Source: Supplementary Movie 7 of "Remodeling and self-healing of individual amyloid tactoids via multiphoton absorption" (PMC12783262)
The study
The authors use a focused infrared femtosecond laser (810 nm, about 100 fs pulses) to heat chosen regions of single tactoids, which are liquid crystalline droplets of short β-lactoglobulin amyloid fibrils in water. They then follow droplet shape and internal order. There are no cells.

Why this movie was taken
It is one of a pair testing cuts in different directions on a cholesteric tactoid, in which fibril orientation rotates through the droplet. Here the cut runs along the bands (the 2R axis); the other movie has a cut across them (along H). The droplet is a hybrid loaded with 30 nm fluorescent nanobeads, shown in green, which are templated by the fibrils so that the cholesteric structure appears as bright and dark bands; one band is half a turn of fibril rotation. Single-panel confocal fluorescence view; printed clock from 0 to about 2 min 6 s; scale bar 25 µm. Switching from laser to imaging takes 7–10 s.

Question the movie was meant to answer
What happens to the droplet's shape, bands and cut region after a cut parallel to the bands, and over what time?

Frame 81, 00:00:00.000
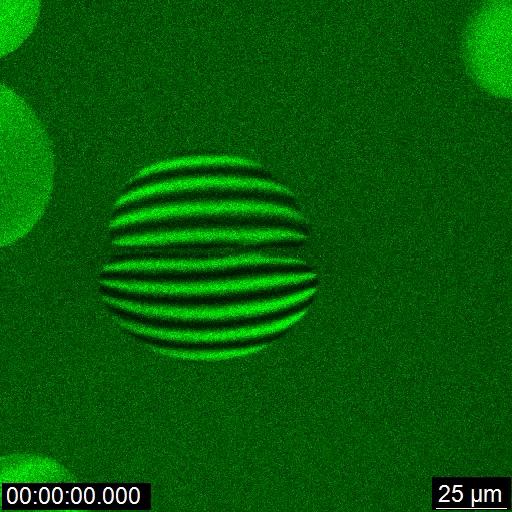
The system is a phase-separated suspension in which short, chiral β-lactoglobulin fibrils concentrate into a droplet, surrounded by a more dilute isotropic phase. Within the droplet, neighbouring fibrils align but twist progressively, forming a cholesteric helix. The fibrils template the nanobeads, so each band marks half a turn; about nine bright bands spaced roughly 9 µm apart imply a pitch near 18 µm in a droplet 75–80 µm across. Interfacial tension favours a round shape, while elasticity favours parallel, evenly spaced layers. The experiment asks how these forces reshape the droplet and its bands after fibril order is broken along one layer.

The droplet has already been cut, since imaging resumes 7–10 s after the laser and no earlier view is shown. Between the fourth and fifth bright bands from the top, a dim strip flanked by two dark lines runs nearly across the droplet, holding those bands about 10 µm apart near mid-droplet. The strip is close to the outside phase in brightness, so it is probably a thin slit of melted, isotropic suspension separating a four-band piece above from a five-band piece below. Right of centre the fifth band kinks up into the slit, so the two pieces nearly touch there. The edge steps inward on both sides at the cut, and the upper piece is narrower than the lower. The remaining bands are continuous, arching away from the cut on either side, so the damage is confined to about one layer. Neighbouring droplets show no bands, perhaps because of their orientation.

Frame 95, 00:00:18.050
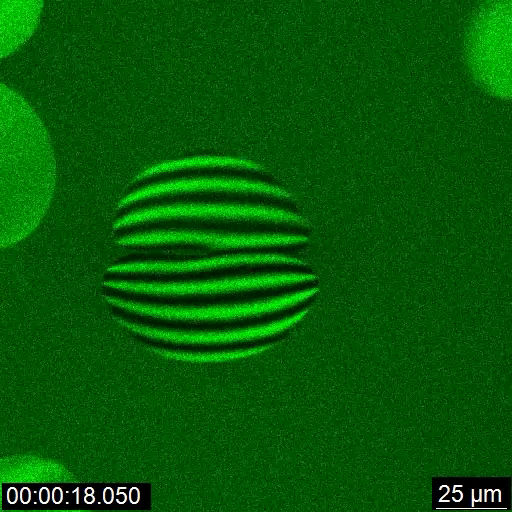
The droplet has begun to heal its cut from a bridge right of centre, and the join spreads outward along the layer in both directions. Within the first 3–9 s the fourth and fifth bands draw together there, closing from about 9 to 6.5 µm apart, and the two dark lines merge into one clean dark band. By 18 s this joined stretch is nearly 30 µm long and reaches almost to the right edge, where only a small dim notch is left.

The longer part of the slit, on the left, stays open. Its tip retreats leftward by about 9 µm over the interval, roughly 0.5 µm/s, and now sits near mid-droplet, where the fourth band bends down to meet the seam. Ahead of the tip the bands do not approach; on the far left they move apart by nearly 1 µm, as if the two pieces pivot about the closing seam. The same four bands lie above and five below on both sides of the tip, so no extra layer ends there. This looks more like two pieces zipping together than a dislocation moving, with fibrils probably realigning across the contact.

The outline barely changes, so internal order is recovering before overall shape.

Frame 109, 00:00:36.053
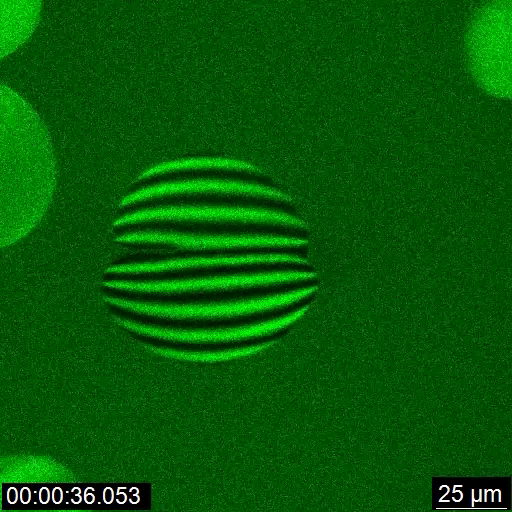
The droplet keeps zipping its two pieces together, having now closed the short slit on the right while the long one on the left continues to shorten. Its tip retreats by another 11–13 µm, about 0.6–0.7 µm/s, leaving some 18 µm of open strip. This fairly steady pace suggests that joining the two faces, which removes interface and lets fibrils align across the seam, works against viscous drag; the movie does not report the forces.

The fourth band is now continuous and fairly straight behind the tip, and the sharp kink in the fifth has relaxed into a gentle slope. Behind the tip these bands lie 6–7 µm apart, while beside the open strip they have been pushed to nearly 11 µm, so the slit's mouth opens by another 1 µm as its inner end closes. The excess of about 4 µm is less than a full band, which fits a thin isotropic gap better than a missing or extra layer. Nine bands remain. A step persists at both edges, deeper on the left, so the outline still lags behind the interior.

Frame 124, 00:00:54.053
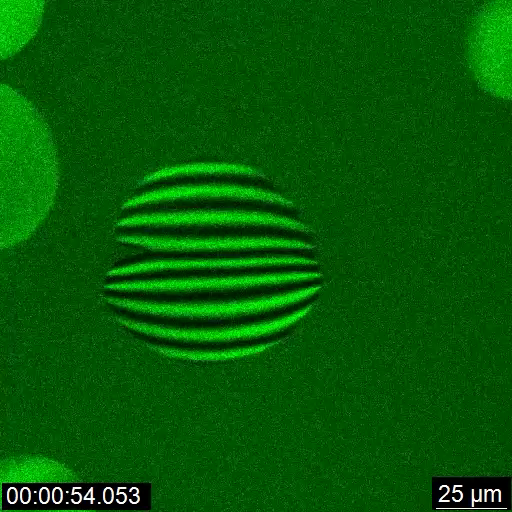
The droplet has closed most of the slit, and its outline is now recovering where the bands joined first. The tip retreats another 10 µm or so toward the left edge, again at about 0.6 µm/s, leaving only a wedge some 8–10 µm long that opens into the surrounding isotropic phase. Behind it, the fourth and fifth bands run continuous and nearly parallel.

On the right, the fifth band lengthens by about 3.5 µm and the inward step flattens into an almost smooth edge; on the left, where the wedge survives, the notch remains. Rejoined layers probably let interfacial tension smooth the surface by sliding fibrils along the bands.

The upper bands also settle about 2 µm toward the cut while the lower ones barely move, shortening the droplet along its helix axis from about 72 to 70 µm with little change in width. In mid-droplet the seam itself stays about 7 µm wide; the layers on either side of it, between the third and fourth bands and between the fifth and sixth, each tighten by about 0.7–0.8 µm. The bulges left by the slit are therefore relaxing into the neighbouring layers, though some rotation or drift out of the optical section could contribute.

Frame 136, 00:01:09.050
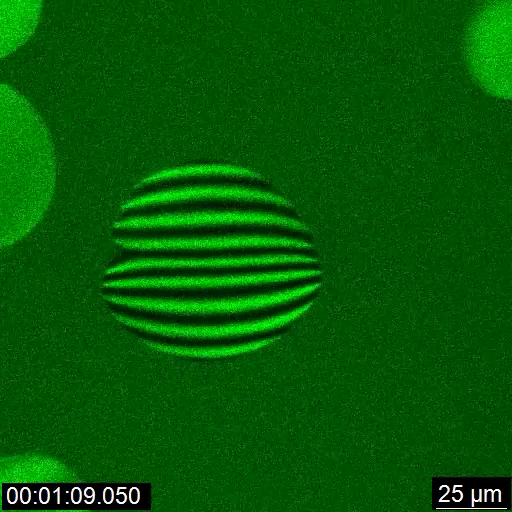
The droplet has closed the slit almost to its left edge, so the band structure is now continuous and only a surface notch marks the cut. The wedge of outside phase shrinks from about 8–10 µm long to a shallow dent. Its inner end keeps its earlier pace until about 1 min 3 s and then slows as it nears the surface.

With the wedge nearly gone, the two pieces meet at their rim. The left end of the fourth band bends down while that of the fifth rises slightly, narrowing their separation at the edge from about 12 to 10 µm. The left ends of the upper bands also dip and lengthen by 1–2 µm. Elasticity is probably restoring even spacing while interfacial tension draws fibrils into the notch.

Nine bands remain, and the right side hardly changes. The upper part is still narrower than the lower, so smoothing the whole outline remains slower than rejoining the layers, probably because it requires fibrils to flow over longer distances.

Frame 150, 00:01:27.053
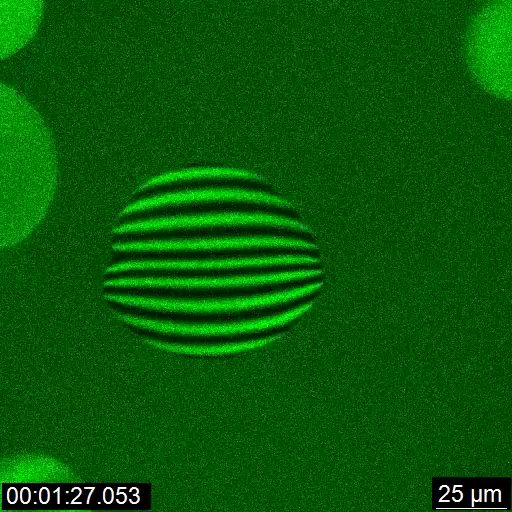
The droplet has now mostly filled the remaining notch, so recovery has shifted from closing the slit to smoothing the surface. The surface at the fourth band's left end moves outward by roughly 2 µm and the band settles toward the fifth, turning the indentation gradually into a shallow step. On the right, the fourth band also lengthens by 1–2 µm. Interfacial tension is probably pulling fibrils along their layers into the concave surface, since sliding within a cholesteric layer is expected to be easier than passing between layers.

The upper and lower ends each draw in by about 1 µm, shortening the droplet along the helix axis by roughly 2 µm while its greatest width stays near 78 µm. This fits redistribution of material into the sides, although slow drift through the optical section remains possible.

All nine bands are still continuous, but spacing is uneven: about 6.5–7 µm between the fourth and sixth, against 8–9 µm for most of the layers farther away. The layers have therefore reconnected without regaining even spacing, and the upper left shoulder remains narrower.

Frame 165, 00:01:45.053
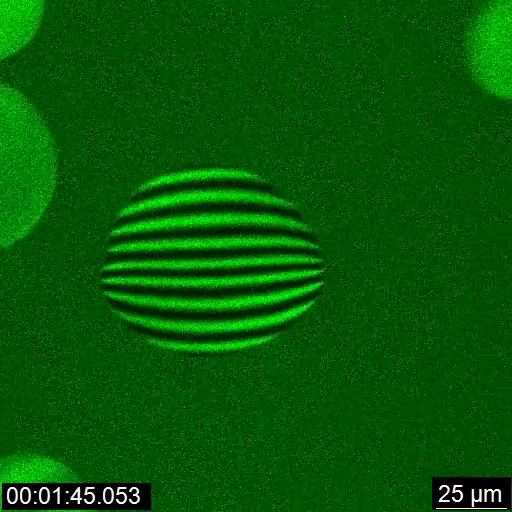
The droplet has erased the last clear surface trace of the cut, leaving a continuous left edge about 1 min 45 s into the recording. The fourth band's left end advances another 1.5 µm or so, while those of its neighbours extend by about 1 µm, turning the step into a smooth curve. Interfacial tension is probably still drawing fibrils outward along these layers.

The droplet keeps flattening, losing about 1.5 µm along the helix axis, while its width rises slightly to about 79–80 µm. The lower bands move roughly 1 µm inward and the bottom one shortens by a few micrometres, consistent with material leaving the poles for the waist. Since this makes the droplet less round, simple rounding cannot explain it. Tactoids need not be spherical at rest: weak interfacial tension, anchoring and elasticity can give prolate or oblate shapes (PMC9120485), so the droplet may be approaching a slightly flattened resting shape. Neighbouring droplets barely change size, so focus drift is less likely, but rotation or drift of this droplet remains possible.

Spacing evens out partly as outer bands tighten to about 7–8.5 µm, but the fifth and sixth remain about 6.3 µm apart, so strain persists near the cut.

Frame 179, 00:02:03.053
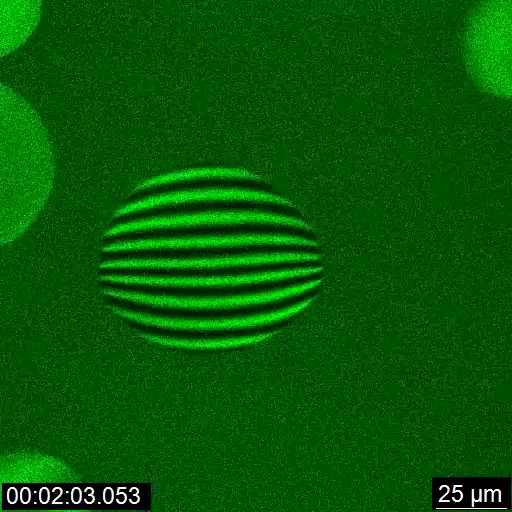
The droplet has nearly settled: its layers are continuous and the outline is smooth, with only slow surface adjustment remaining. It shifts about 1 µm together with its neighbours, so that motion is drift. After allowing for it, the left end of the fourth band still extends by roughly 1 µm, rounding out the last of the upper left shoulder, probably because interfacial tension is still drawing fibrils along the layers there.

The flattening of earlier intervals has almost stopped, with the droplet holding near 66.5 µm along the helix axis and 80–81 µm across. This slowing suggests that the driving forces have largely relaxed.

Nine continuous bands remain, but the fourth to sixth are still about 7 µm apart, against roughly 7.5–8.5 µm elsewhere. The droplet has thus repaired its topology within about 1 min 10 s and its outline by about 2 min, while some layer strain persists. Evening out the pitch probably requires slower flow or fibril rotation between layers, though a tilted optical section could also contribute.

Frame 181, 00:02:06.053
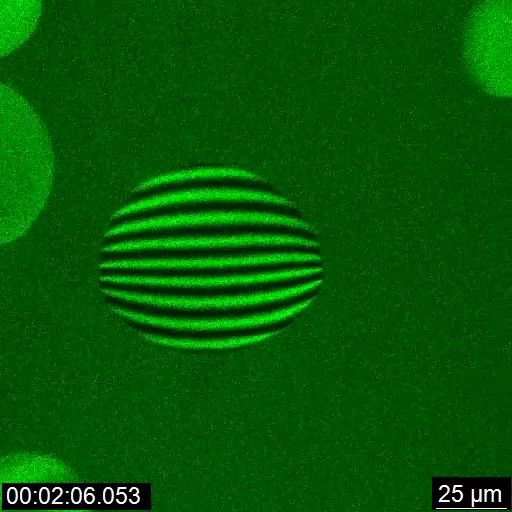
The droplet does not visibly change over these last 3 s: its nine layers stay continuous, the outline stays smooth, and it holds near 66 µm along the helix axis and 80 µm across. At the recent pace of about 1 µm per 18 s, the surface would move less than 0.2 µm, so this pause cannot tell a droplet at rest from one still creeping. The central layers also remain slightly closer together than those above, so the strain left by the repair has not visibly relaxed.

Over the whole movie, the fibrils restore continuous layers first, probably because the two pieces left by a cut along the layers already face each other with matching layers, so they can zip together without breaking or reconnecting bands; the surface smooths afterwards. The droplet ends flatter than it began imaging, but without a view before the cut, the movie cannot show whether it has regained its original shape or layer number.

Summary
Short chiral amyloid fibrils concentrate into a droplet and twist from layer to layer. Elasticity favours parallel, evenly spaced layers, while interfacial tension favours a compact, smooth outline. At 0 s the droplet is already cut: a dim strip, probably a slit of melted isotropic suspension, separates a four-band piece from a five-band piece, with notches at both edges. Within 3–9 s the bordering layers join right of centre, and the seam spreads both ways like a zip. The short right arm closes by about 30–36 s. The longer left arm closes at about 0.6 µm/s, its mouth opening by about 2 µm before closing, and the layers are continuous near 1 min 9 s. The right edge smooths by about 54 s, but the left notch fills only by 1 min 45 s, probably as fibrils slide along the layers. Nine bands persist throughout. The droplet shortens along its helix axis by about 8–9 µm while widening by only 1–2 µm at its waist, and slows by 2 min.

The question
After a cut parallel to the bands, the droplet closes the damaged region along the layer. Bands become continuous in about 1 min 9 s, and the outline becomes smooth by about 1 min 45 s, with slight adjustment until 2 min. This matches the authors' caption, which gives recovery in about 2 min. The droplet ends flatter, with central bands slightly compressed. The 0 s, 18 s, 36 s and 1 min 9 s frames show the bands healing; the 1 min 45 s and 2 min 6 s frames show the shape recovering. In the companion movie of a cut across the bands, the halves join only between about 2 and 3 min and the last notch closes after about 5 min, so that single example heals more slowly. The caption calls the end state the original tactoid, but without a pre-cut view or the first 7–10 s this movie cannot show return to the original shape and layer number.

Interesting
1. The cut closes from an off-centre bridge at nearly constant speed. Loss of interface and elasticity may be working against viscous drag. The motion is clear, but its cause is not. At 36 s the bands beside the open strip are only about 4 µm farther apart than behind the tip, less than a full band, and the band count is the same on both sides of the tip. That favours an isotropic slit over an edge dislocation; polarised imaging could confirm it, and repeated cuts could test what sets the bridging point.

2. The droplet becomes less round as it heals, its height-to-width ratio falling from about 0.95 to 0.83. Only about 3 µm of the shortening comes from the cut gap; layers above and below tighten too, while the fourth band lengthens by about 8 µm. Material may move from poles to waist, leaving stored strain or approaching an oblate resting shape. I am moderately sure, since tilt could contribute. Z-stacks before and long after cutting would test it.

3. Large neighbouring droplets show no bands. They may be viewed along their helix axes or lack cholesteric order; I am unsure which. In the companion movie one neighbour shows broad bands and another none. Three-dimensional imaging with polarised light would tell.

